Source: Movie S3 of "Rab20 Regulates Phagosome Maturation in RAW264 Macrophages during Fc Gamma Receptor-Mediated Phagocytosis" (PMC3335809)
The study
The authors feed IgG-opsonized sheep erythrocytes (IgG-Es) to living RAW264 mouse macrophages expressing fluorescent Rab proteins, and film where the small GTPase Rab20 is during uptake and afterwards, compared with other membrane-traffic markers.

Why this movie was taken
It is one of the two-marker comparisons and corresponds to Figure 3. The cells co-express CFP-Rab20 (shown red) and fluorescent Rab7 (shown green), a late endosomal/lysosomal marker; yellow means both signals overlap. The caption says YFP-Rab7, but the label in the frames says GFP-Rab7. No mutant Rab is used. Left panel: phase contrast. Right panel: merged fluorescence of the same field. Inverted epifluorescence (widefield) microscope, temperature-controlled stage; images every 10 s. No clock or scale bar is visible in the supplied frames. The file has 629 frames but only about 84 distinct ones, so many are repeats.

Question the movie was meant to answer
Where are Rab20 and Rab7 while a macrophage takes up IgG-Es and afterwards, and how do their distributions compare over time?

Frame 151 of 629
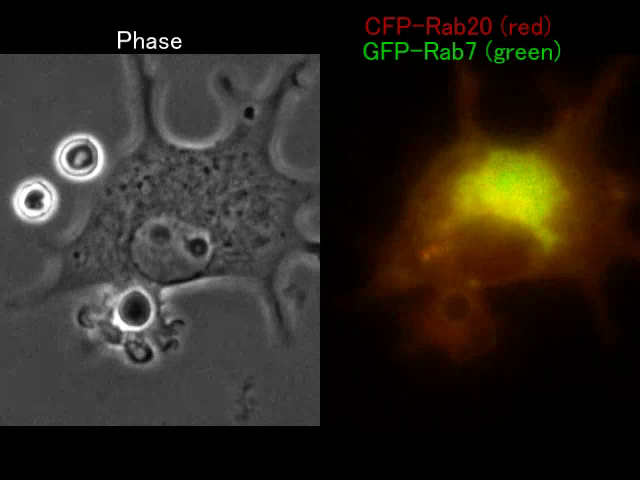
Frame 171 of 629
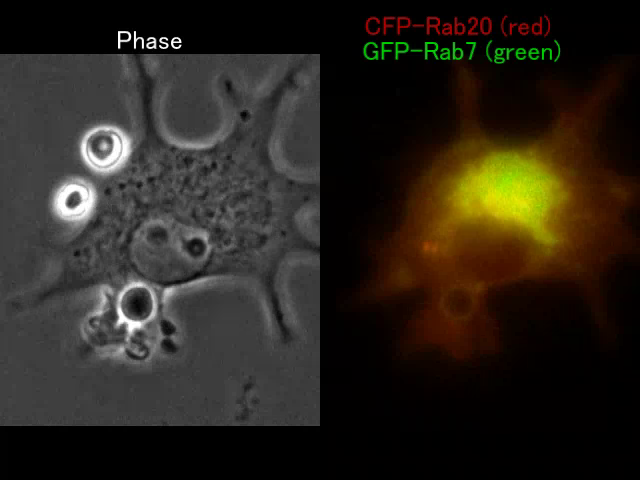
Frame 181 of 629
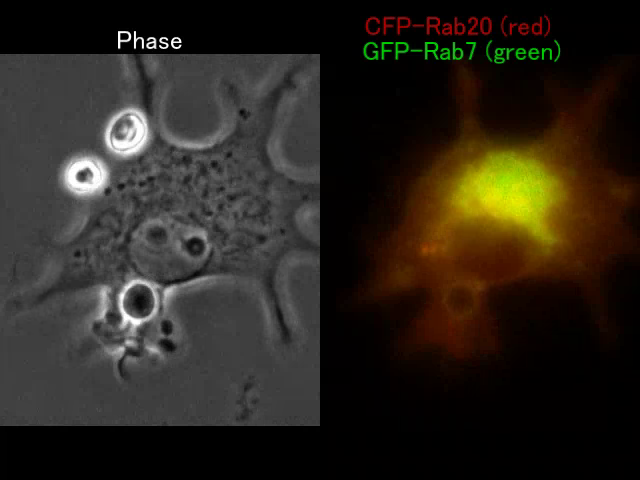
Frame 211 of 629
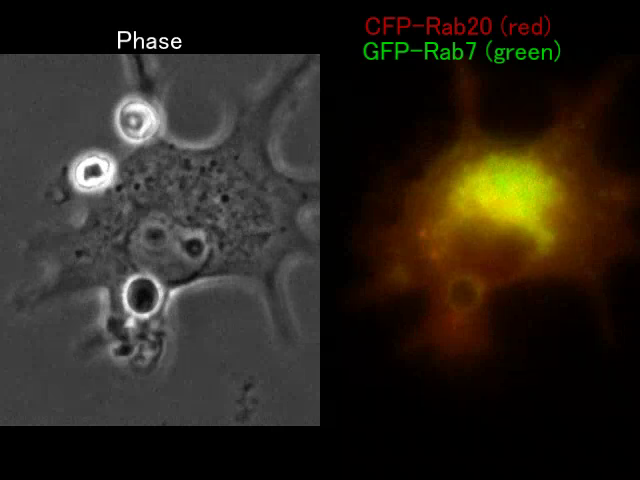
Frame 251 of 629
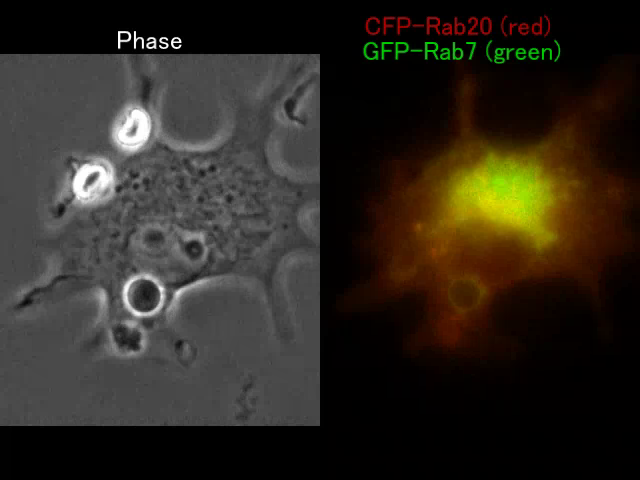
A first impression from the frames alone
Rab7 builds up on the first phagosome while Rab20 stays, instead of replacing it. Seen: a faint ring carrying both Rabs appears soon after the erythrocyte becomes uniformly dark. The Rab7 share then rises in steps, while Rab20 levels off and is still present at the end. The ring becomes more Rab7-rich than nearby cytoplasm, so bleed-through from Rab20 alone does not explain it. Known: Rab conversion is often pictured as one Rab giving way to the next, with Rab7 marking the late stage. Inference: Rab20 and Rab7 may share one membrane for minutes under separate control. Rab20 could saturate early or be retained while Rab7 is still being loaded. Only one phagosome shows this, and an early Rab20 rim could be hidden in the haze.

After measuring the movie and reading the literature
Rab7 joins Rab20 on an engulfed cell
On one swallowed red blood cell, the protein Rab7 kept building up on the surrounding membrane while a faint Rab20 ring was still visible at about ten minutes, an overlap the authors had already reported and plotted.

A macrophage that swallows an antibody-coated erythrocyte wraps it in a membrane that changes identity by exchanging Rab proteins. The reader noted that on one such phagosome Rab7 builds up while Rab20 stays.

First, what could not be tested or went against it. Only 1 of 3 phagosomes, in one cell, shows the ring, and no other movie pairs these two Rabs. There is no cytosolic reference, no bleed-through control and no longer film. A neighbouring phagosome with no convincing ring scores as high in red as the good one, by fit and by direct contrast. Hazy Rab20 around a dark hole can thus imitate the red values, and Rab20's persistence rests on seeing the thin ring.

What is seen is still clear in outline. Each image is 10 s. With channels separated, a ring appears in both and remains to the end. Rab7 rises from about 5 to 25 grey levels between 2 and 9 min, and its late contrast is well above the ring-poor phagosome (20-26 against 7-11). Nuclear brightness is steady, so bleaching is minor.

Three details are weaker. The "step" near 8 min occurs in both colours. Rab20 "levelling off" depends on the measure: the all-round fit does not fall, but contrast on the nucleus-facing side peaks near 5 min and drops by a third to a half. Which Rab comes first is undecided: the fit favours Rab20 by under a minute, while by eye the green ring appears first. Subtracting up to 0.45 of the green leaves a steady red ring; 0.6 does not, so partial bleed-through remains possible, although the authors report none.

The best explanation is ordinary overlapping maturation, with the movie ending before Rab20 has left. Separate control, saturation or retention are untested.

The source paper already reports it. Its text describes the colocalization, citing this movie; Fig. 3 shows this same phagosome with a Rab20 ring at 10 min; Fig. S2 plots four experiments, with Rab20 peaking near 4 min and about halved by 10 min, when Rab7 peaks. So Rab20 does decline on average as Rab7 rises, while still overlapping it. S4 by eye and Fig. 1 at 20 min also suggest it leaves. Later work reports about 20 min of Rab20 residence and overlapping windows on M. tuberculosis phagosomes; Rab21 and Rab7 overlap similarly on macropinosomes. Nothing new is established, so interest is low.

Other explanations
1. Bleed-through of GFP/YFP-Rab7 supplies the late red ring. For: frame label (GFP) conflicts with caption (YFP), and GFP would leak more into a 435/490 set; subtracting 0.6 x green makes red fall from 7.5 to 4.6; the perinuclear red/green slope reaches 0.56 in the earliest frame. Against: that slope is mostly 0.32-0.5, and subtracting 0.32 or 0.45 leaves red at 10-12 or 8-9; ring slope starts at 1.57; authors state neither signal was detected through the other filter set. Sole cause ~0.08; partial contribution likely enough to keep open.

2. The red rim is cytosolic Rab20 around an excluded volume. For: the ring-poor phagosome scores as high as phagosome 1 in red, by fit and by peak-minus-outside. Against: a thin red ring is visible in the movie and in Fig. 3 at 10 min. Main cause late ~0.15; before ~3 min ~0.45.

3. Rab20 is already leaving and this is masked. For: nucleus-facing fall after ~5.7 min, Fig. S2, fading in S4. Against: flat all-round fit. ~0.55; compatible with overlap, not with strict retention.

4. Focus or shape explains the whole Rab7 rise. For: the step near 8 min is in both channels. Against: stable nuclear signal, changing ratio. ~0.05.

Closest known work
Nearest: PMC3335809, the source (opened). Same cell, same phagosome, same overlap, plotted over 20 min. Left as new: nothing established; only that this one phagosome's all-round fit shows no Rab20 fall by 10 min, which a second measure contradicts.

PMC4004979 (passages opened): EGFP-Rab20 on phagosomes ~20 min, prolonged Rab5a, delayed acidification. Same: minutes-long Rab20 residence. Differs: no Rab7 co-imaging in the passages read.

PMC5432432 (passages opened): EGFP-Rab7 on M. tuberculosis phagosomes from ~6 to ~60 min; overexpressed EGFP-Rab20 early and to 24 h. Same: overlapping time windows. Differs: pathogen phagosome; each is a separate EGFP fusion.

PMC2726762 (passages opened): Rab21 and Rab7 overlap on RAW264 macropinosomes. Different Rab and organelle.

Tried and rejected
First S1 tracker: jumped to neighbouring phagosomes; discarded. Guided S1 fit: second phagosome 16.7 at 6.7 min, peak 24.9 at 8.0, 16-20 at 11-15; a ring-poor hole scores similarly, so not evidence. S4 fit: Rab20 18-24 throughout although the visible ring fades; same limitation. Third phagosome as a repeat: radius at or near the search limit, haze dominated; kept only as an adverse control. Bleed-through as sole explanation: disfavoured up to 0.45, not excluded at 0.6. Bleaching: rejected. Claim that Rab20 precedes Rab7 here: withdrawn as not shown. Movie S5 not opened: mutant Rab20 with Lamp1, no Rab7.

